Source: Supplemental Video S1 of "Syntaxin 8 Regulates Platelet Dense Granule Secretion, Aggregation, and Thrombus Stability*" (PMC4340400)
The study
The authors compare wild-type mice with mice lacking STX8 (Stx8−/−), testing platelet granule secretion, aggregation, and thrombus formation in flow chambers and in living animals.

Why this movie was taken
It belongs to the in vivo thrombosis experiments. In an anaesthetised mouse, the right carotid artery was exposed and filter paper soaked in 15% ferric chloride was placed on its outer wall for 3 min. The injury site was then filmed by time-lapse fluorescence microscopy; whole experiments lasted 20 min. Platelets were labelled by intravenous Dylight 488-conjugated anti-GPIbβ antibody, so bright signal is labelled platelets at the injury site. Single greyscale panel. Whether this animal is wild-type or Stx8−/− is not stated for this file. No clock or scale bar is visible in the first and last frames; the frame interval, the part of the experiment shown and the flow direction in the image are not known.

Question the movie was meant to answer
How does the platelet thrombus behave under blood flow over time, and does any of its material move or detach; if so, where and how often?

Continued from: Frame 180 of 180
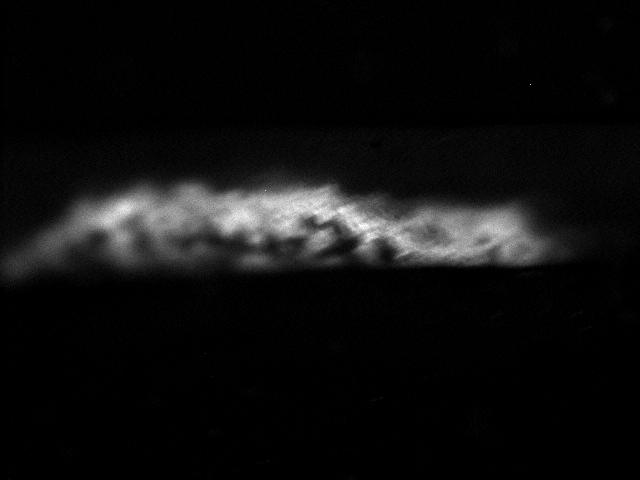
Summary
In arteries generally, ferric chloride injury lets von Willebrand factor and collagen capture platelets. Released ADP and thrombin then activate αIIbβ3, which joins platelets through fibrinogen. STX8 is being tested in the secretion step of that loop. This movie opens after the building phase: anti-GPIbβ-labelled platelets already form a long thrombus that probably leaves part of the lumen open.

From frame 1 to 180 its core stays anchored. The oblique platelet ridge and the dark pockets beneath it keep their arrangement, while clot and tissue specks rock together, probably with breathing or the pulse. Brief streaks (20–21, 39, 98, 111, 180) are motion during exposure, and a step in brightness at 45–46 affects the whole scene.

The luminal surface is deformable and creeps toward the thick end, probably downstream. The shoulder's cap flattens (40–44); a knob forms on its outer flank (56–76), leans and is shed (86–90). A bead lifts beside the ridge crest (103–107). A cluster beside the shoulder is pulled out (113–118) and settles as a knob (by 126). The tail at the thin end fades throughout. No rapid growth or core contraction is visible, though the margin thickens slightly after about 141.

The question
The thrombus core resists blood drag, but its surface moves repeatedly, mostly along the thick shoulder and always toward the thick end. One detachment is visible: the flank knob collapses at 87, trails off as a dim haze by 90, and leaves the flank about one-eighth lower to the end. A smaller point on the shoulder's crest vanishes at 82–84 and may be a second loss. The cluster pulled out at 113–126 can be followed throughout and stays attached.

That makes one clear loss, and perhaps two, in 180 frames, besides gradual loss from the thin-end tail. Single platelets or fragments passing between frames would be missed. Detachment frequency per minute and the effect of STX8 cannot be determined without frame timing and genotype.

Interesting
1. Surface clusters lean, creep and break away while the core holds. This fits the model of a stable, fully activated core under a flow-sensitive shell of weakly activated platelets [PMC4284388]. The movement is well supported; the shell's activation state is not reported here. Test: label P-selectin and fibrin, track clusters in three dimensions, and compare genotypes.

2. The pockets persist without filling or closing. They could hold red cells, fibrin or plasma, or be platelets the antibody reached poorly. Persistence is certain; contents are unknown. Test: co-label red cells and fibrin, infuse a fluorescent dextran, and section the clot.

3. The thin end, probably upstream, changes steadily: the tail beyond it loses about four-fifths of its signal while the luminal corner rises by roughly a tenth. Nearby tissue specks do not dim, so a general focus drift is unlikely. Platelets may be lost from the tail while others join the corner, or the tail may fold in. Confidence is moderate for the change and low for the cause. Test: take gated z-stacks and give a second-colour platelet label midway to mark newcomers.

